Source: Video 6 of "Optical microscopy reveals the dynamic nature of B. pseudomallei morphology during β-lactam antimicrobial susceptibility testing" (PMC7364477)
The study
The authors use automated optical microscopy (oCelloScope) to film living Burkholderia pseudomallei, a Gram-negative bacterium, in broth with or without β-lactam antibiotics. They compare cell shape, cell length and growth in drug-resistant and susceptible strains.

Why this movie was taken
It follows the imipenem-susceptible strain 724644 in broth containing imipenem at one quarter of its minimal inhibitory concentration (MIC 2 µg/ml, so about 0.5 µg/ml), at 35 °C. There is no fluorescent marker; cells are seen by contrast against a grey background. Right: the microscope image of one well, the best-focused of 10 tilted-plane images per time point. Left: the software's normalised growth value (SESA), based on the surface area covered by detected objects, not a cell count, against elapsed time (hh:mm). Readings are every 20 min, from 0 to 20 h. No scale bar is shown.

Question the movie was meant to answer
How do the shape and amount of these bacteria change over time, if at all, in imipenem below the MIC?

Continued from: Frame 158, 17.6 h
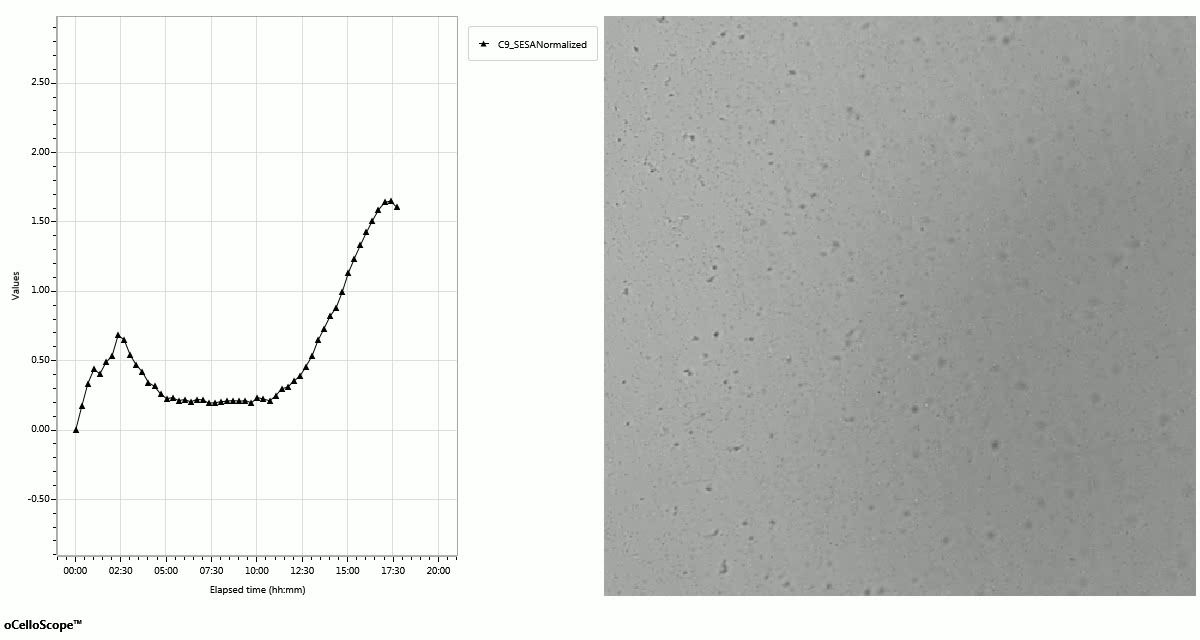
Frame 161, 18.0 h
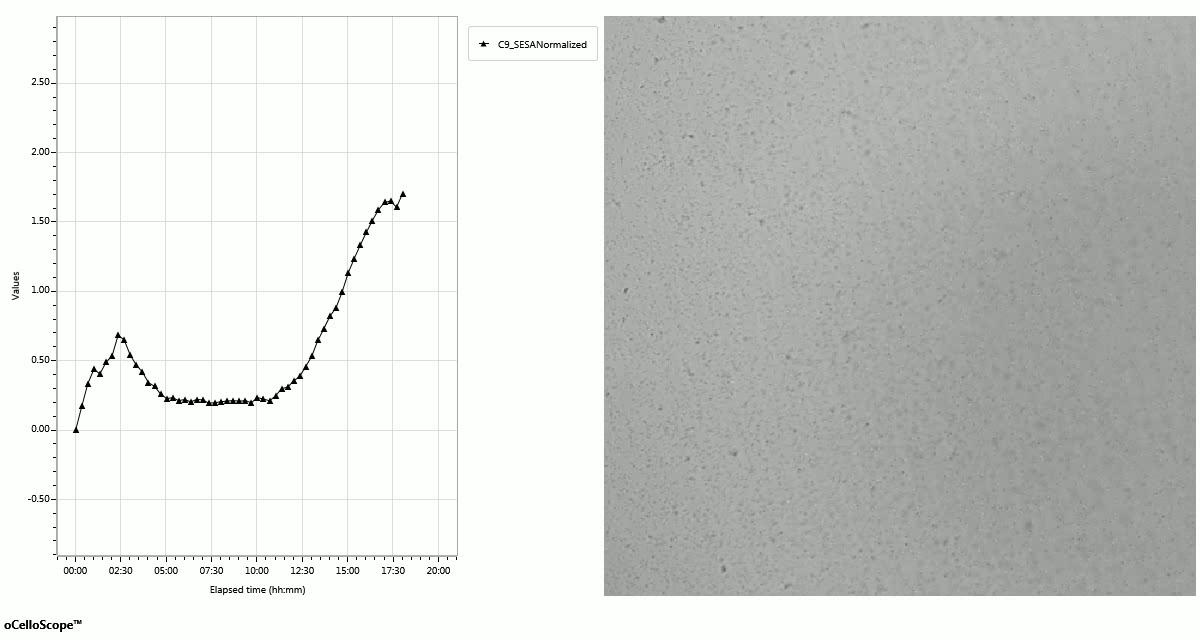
The bacteria are still gaining detectable biomass, but slowly: the growth value rebounds from about 1.60 to 1.70, its highest so far, so the dip at 17.6 h was a fluctuation and my statement that the gain had stopped was premature. Across the last hour the net gain is only about 0.06, roughly what one reading added just before, so the slowing still holds. Approaching stationary phase, with nutrients or oxygen running down, remains a likely cause, alongside undercounting of crowded cells.

Dense, short bodies now fill the broth more evenly, including the side where they had looked faint, while most of the larger dark bodies disappear within this one reading. Such a sudden, field-wide change suggests a different focal plane rather than clumps dispersing or lysing, and it could itself account for part of the rebound. The larger bodies may still lie at another depth. No filaments or clearly swollen cells appear, so division still seems to keep pace with elongation.

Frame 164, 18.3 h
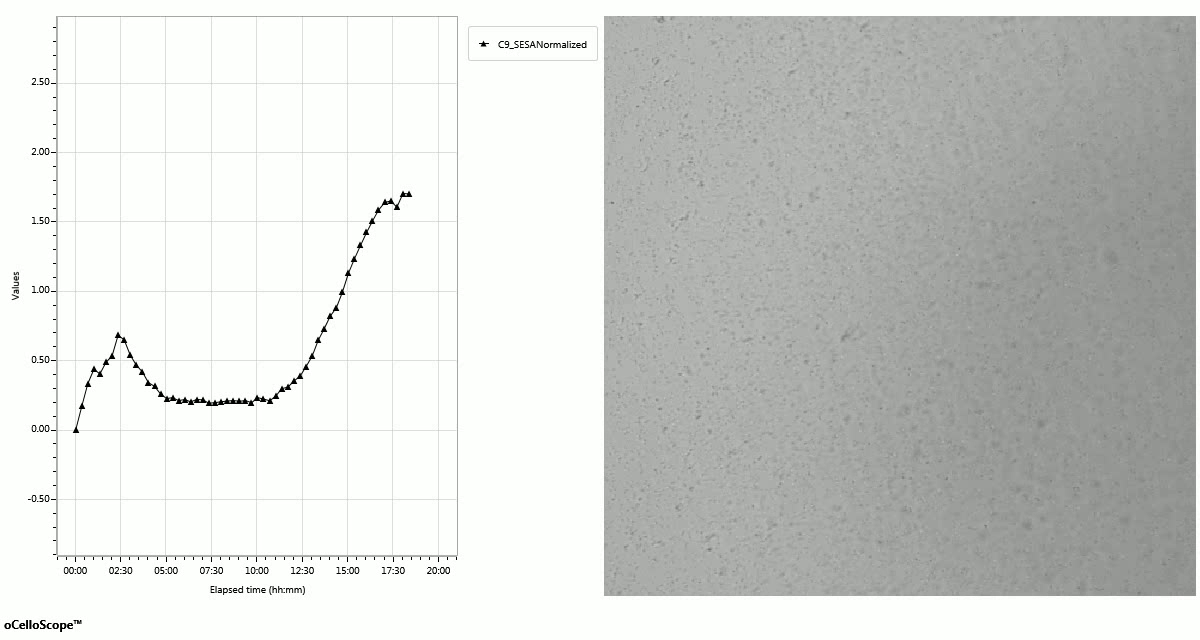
The bacterial population holds its new level without adding measurable biomass: the growth value stays at about 1.70. Because the rebound at 18.0 h did not fall back, the 17.6 h dip looks still more like a fluctuation than a loss of cells. Over the last hour or so, the value has gained only about 0.05, compared with roughly 0.1 per reading in mid-regrowth. The culture is therefore probably nearing stationary phase as nutrients or oxygen run down, although undercounting of crowded cells could flatten an area-based value in the same way.

Short bodies remain dense through the broth. A few larger, blurred bodies are visible again on the darker side, which fits clumps lying outside the sharpest focal plane better than clumps that had dispersed or lysed. One small slanted dark streak among the cells is probably a few cells lying together; a single elongated cell cannot be excluded, but it would be an exception and not a population-wide division block.

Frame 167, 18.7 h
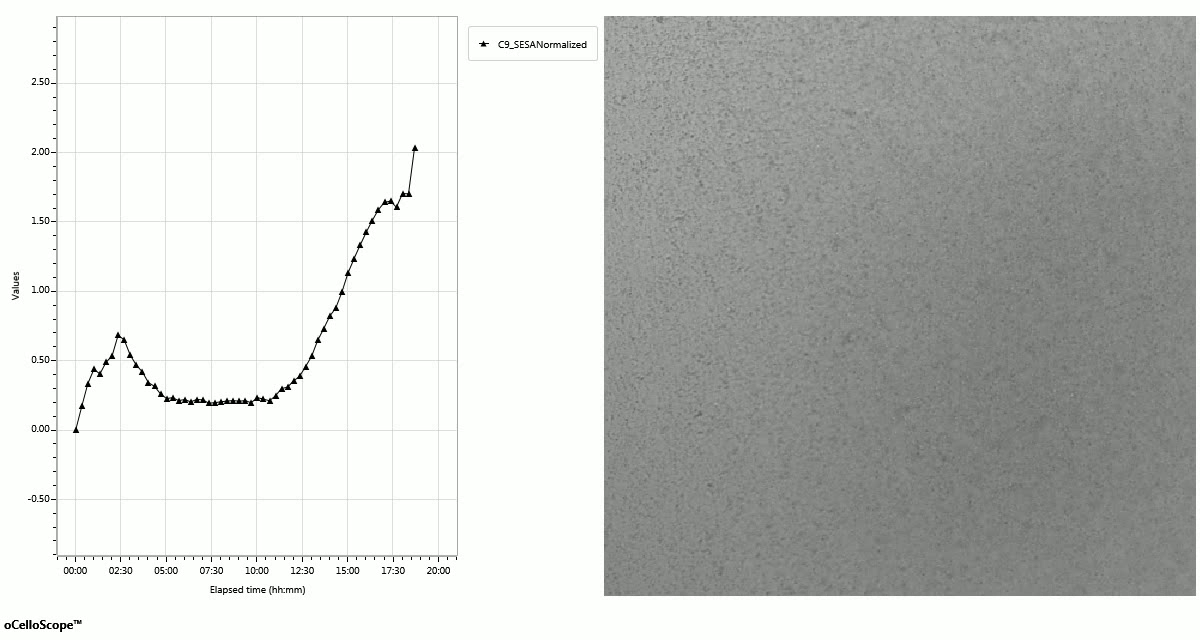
The bacteria now register as a much denser population, but not because they suddenly grew faster. The growth value jumps from about 1.70 to 2.03 in one reading, over three times the mid-regrowth step and straight after a level one. On its logarithmic scale this is about a doubling of covered area in 20 min, against a doubling time of about one hour at the fastest regrowth and 46 min for drug-free cells at 37 °C (PMC6004011), so division alone cannot supply it.

A closely packed field of short bodies replaces the looser scatter, and the whole field darkens. More probably, the best-focused plane has moved to a depth crowded with cells, or cells have settled into it; a lighting change could also alter detection. Most of the blurred larger bodies are no longer distinct, as a change of plane would also produce.

The preceding flattening may therefore have been partly undercounting, which weakens my case for stationary phase. No filaments or lysis are evident, though crowding makes individual shapes harder to judge.

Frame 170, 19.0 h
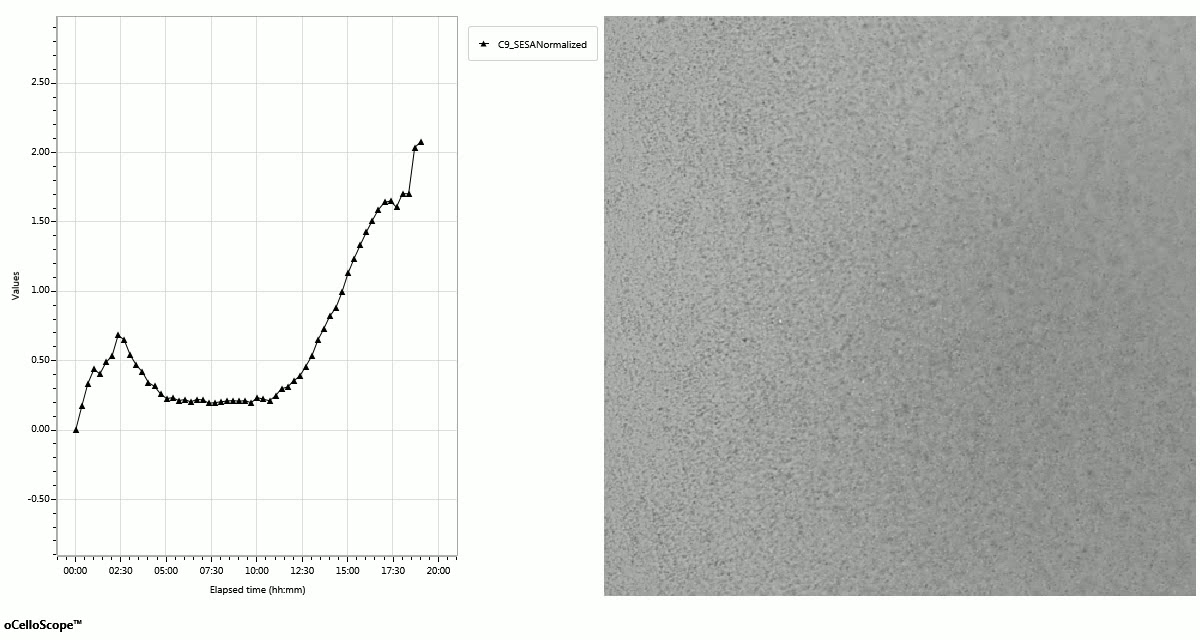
The bacteria hold their higher detected level and add only a little more: the growth value rises from about 2.03 to 2.08, a step close to the slow ones near 17 h. A burst of fast growth should have carried on into this reading, so the small step supports the view that the 18.7 h jump came mostly from more cells being detected. The field has brightened again without the value falling back, which makes darkening alone a poor explanation for the jump; a focal plane richer in cells, or cells settling into it, fits better.

Closely packed, short bodies now stand out clearly over much of the field and remain fainter on the darker side. Slow net growth, perhaps limited by nutrients or oxygen, is likely, but one small step cannot separate it from crowding. No filaments or obvious lysis appear, so septum formation still seems to keep pace with elongation, although rounded cells and short rods cannot be told apart.

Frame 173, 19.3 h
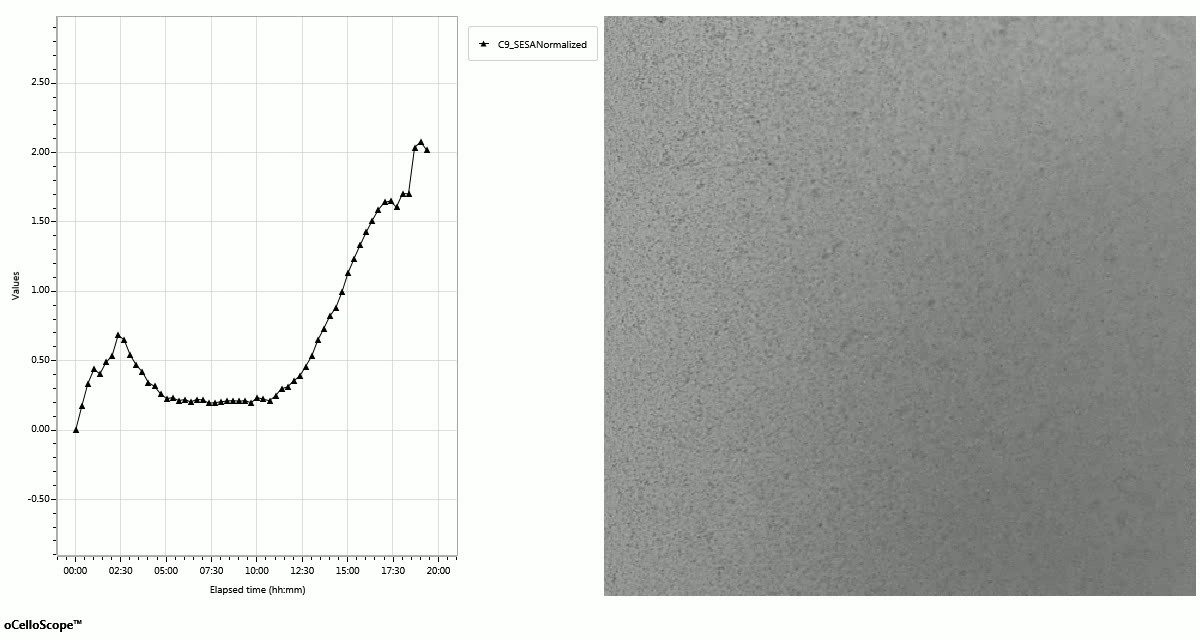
The bacteria show no further net gain at this reading: the growth value slips from about 2.08 to 2.02, a drop close in size to the one at 17.6 h, which reversed by the next readings. The population still registers almost all of its 18.7 h jump, so that higher level has lasted three readings, although the small rise at 19.0 h now looks within the flicker and is weak evidence of continued growth.

As at 17.6 h, the field darkens and the short bodies lose contrast, mainly on the already darker side, while those on the lighter side remain closely packed. Cells there are therefore more probably undercounted, through turbidity, focus or lighting, than lost to lysis. Growth may well be slowing as nutrients or oxygen run down, but the detection shifts prevent a firm call of stationary phase. A few dark streaks and blurred bodies are probably cells lying together or clumps; no clear filaments or bulging cells appear.

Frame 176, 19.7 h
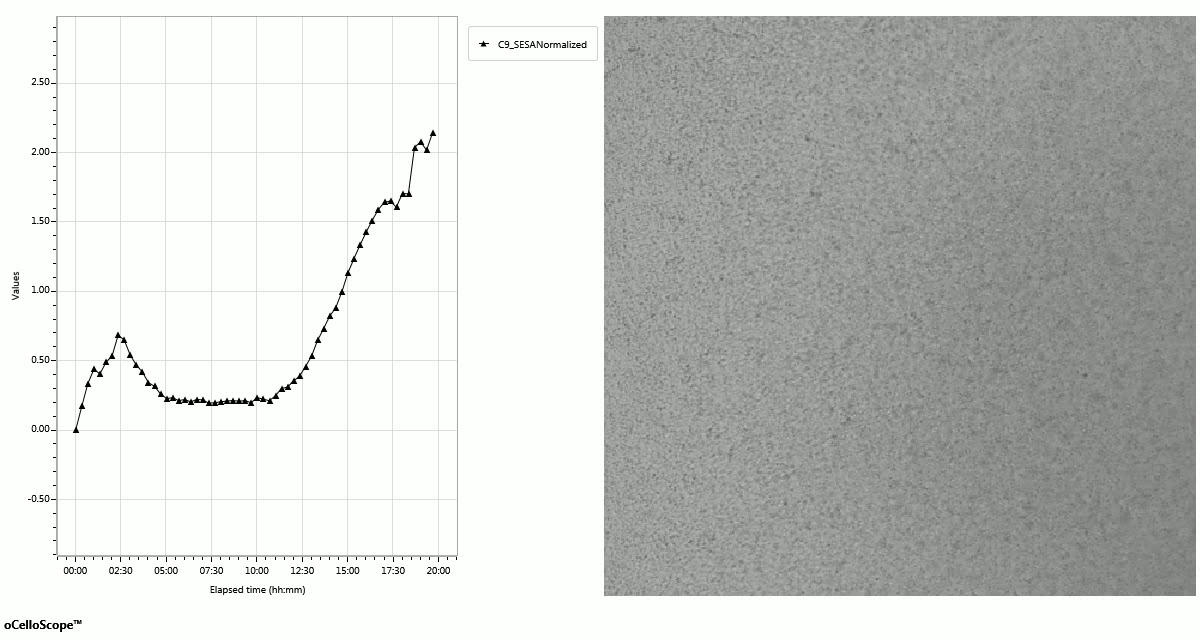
The bacteria still show a slow net gain: the growth value rises from about 2.02 to 2.14, its highest so far, so the 19.3 h dip was another fluctuation and not a loss of cells. Short bodies on the darker side, faint one reading earlier, are visible again as the field brightens, which supports undercounting over lysis. Some of this rebound is therefore recovered detection. Since the 18.7 h jump, the population has gained only about 0.1 in an hour, about what one reading added in mid-regrowth, so growth is probably slowing as nutrients or oxygen run down, though crowding could flatten the value too.

The cells remain densely packed and compact, without clear filaments or bulging. The descendants of the survivors thus appear to divide about as fast as they elongate, suggesting that whatever imipenem remains no longer limits septum or side-wall synthesis enough to show. Drug decay, β-lactamase and tolerant or mutant survivors all remain possible, and rounding of single cells cannot be excluded.

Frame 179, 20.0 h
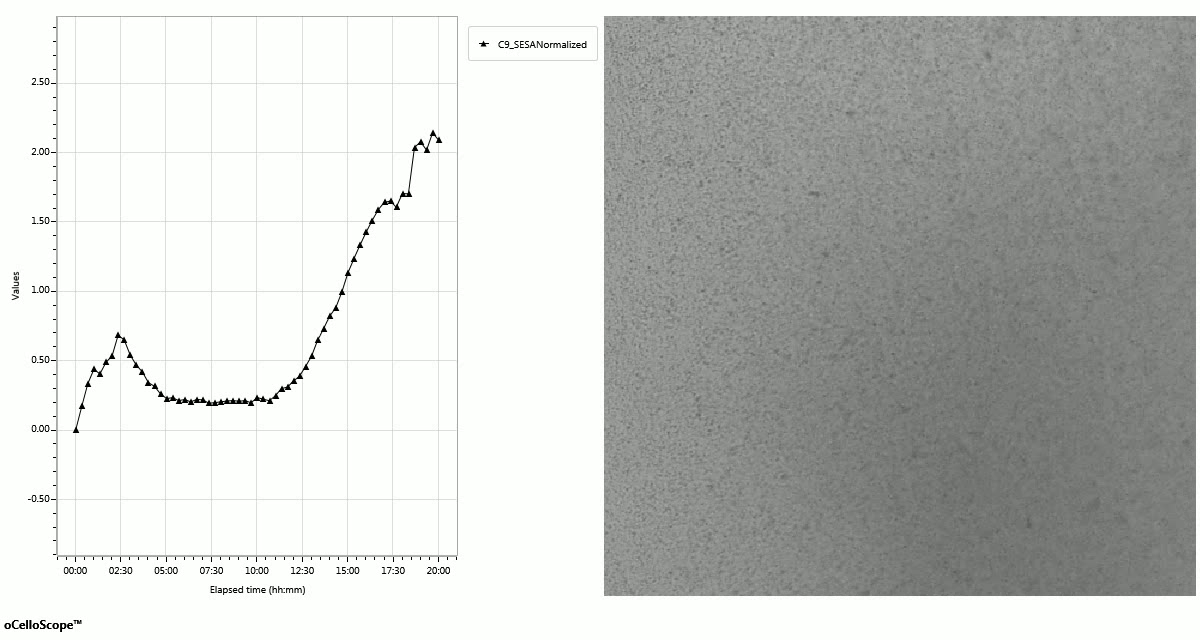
The bacteria end the movie dense, with no clear further gain: the growth value slips from about 2.14 to 2.09. As at 17.6 and 19.3 h, the drop comes as the darker side deepens and its short bodies fade, while those on the lighter side stay closely packed, so undercounting is likelier than lysis. The population has gained only about 0.06 since 18.7 h, within this flicker, so my claim of a slow net gain at 19.7 h was too firm. Approach to stationary phase is likely but unproven.

Over 20 h, a quarter-MIC of imipenem was followed by compact enlargement and then loss of many cells, a plateau of about six hours in which small bodies slowly replaced enlarged ones, and exponential regrowth at about one doubling per hour. Imipenem probably swelled and lysed many cells until it decayed or tolerant survivors took over, though no bursting was seen directly. No clear filaments formed, which argues against a sustained, population-wide block of septation. The early swelling favours side-wall failure from PBP2 inhibition, but rounding of single cells is not resolved.

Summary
B. pseudomallei keeps its rod shape and divides by cross-linking new peptidoglycan with PBPs, which imipenem acylates. The growth value, which behaves like a base-10 logarithm of covered area, first rose to about 0.68 at 2.3 h. Settling into focus probably helped in the first hour, but the bacteria then also became larger and darker while staying compact. These enlarged bodies disappeared, and the value fell to about 0.22 by 5 h, nearly a threefold loss of area. Wall failure and lysis would explain this, but no cell was seen bursting. A plateau near 0.20 lasted until about 10.8 h; within it, small, faint bodies began to increase after about 7 h as enlarged ones became rare. Survivors then regrew, passing 0.65 by 13.4 h and 1.42 by 16 h, at about one doubling per hour between those times, probably as imipenem decayed or was hydrolysed, or because the survivors were tolerant or resistant. Gains slowed from about 17 h, perhaps as nutrients or oxygen ran down. The jump from 1.70 to 2.03 at 18.7 h is about a doubling in 20 min, too fast for division, and reflects more cells being detected. The bacteria ended dense, near 2.1, with stationary phase likely but unproven.

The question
The movie answers the question on amount and, partly, on shape. A quarter of the MIC did not prevent growth: cells rose, fell, and regrew to a dense culture, as the sparse field at 10.8 h and the dense ones at 17.3 and 20.0 h show. On shape, the bodies changed in two steps: compact enlargement by 2 to 3 h, then small bodies of about the starting size during regrowth. Fixed bodies kept their contrast meanwhile, so focus alone does not explain this. No filaments formed, unlike in companion films of this study where cells lengthen plainly within about 3.5 h. Enlargement without lengthening fits rounding from PBP2 inhibition, the target and outcome described for imipenem (PMC6299660), but true spheres cannot be told from short rods or pairs here, and late frames are too crowded to judge. Without an identified drug-free control of this strain, the changes cannot be firmly assigned to imipenem.

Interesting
1. Cells fell and then regrew below the MIC. An endpoint reading would miss this. Drug decay, β-lactamase, or tolerant or resistant survivors could explain it. I am confident of the curve but unsure of the cause. Viable counts, imipenem assays over time, and MIC and re-exposure tests on regrown cells would separate them.

2. The early rise and the late rise through the same growth value were made differently: fewer, larger, darker bodies at 2 to 3 h, about twice as many small, faint ones at 13 h. An area value alone would call both growth. I am fairly confident of the size difference, less so that the early cells were spheroplasts. High-magnification imaging with a membrane stain, plus PBP competition assays using fluorescent penicillin, could test this against drug-free cells.

3. Larger, stationary bodies appeared around 17 h, then mostly vanished from view at 18.0 h. They may be aggregates or early biofilm hidden by a focal shift. I have low confidence, since cells inside them are unresolved. Full focal stacks, live/dead staining and matrix staining would distinguish clumps from swollen cells.

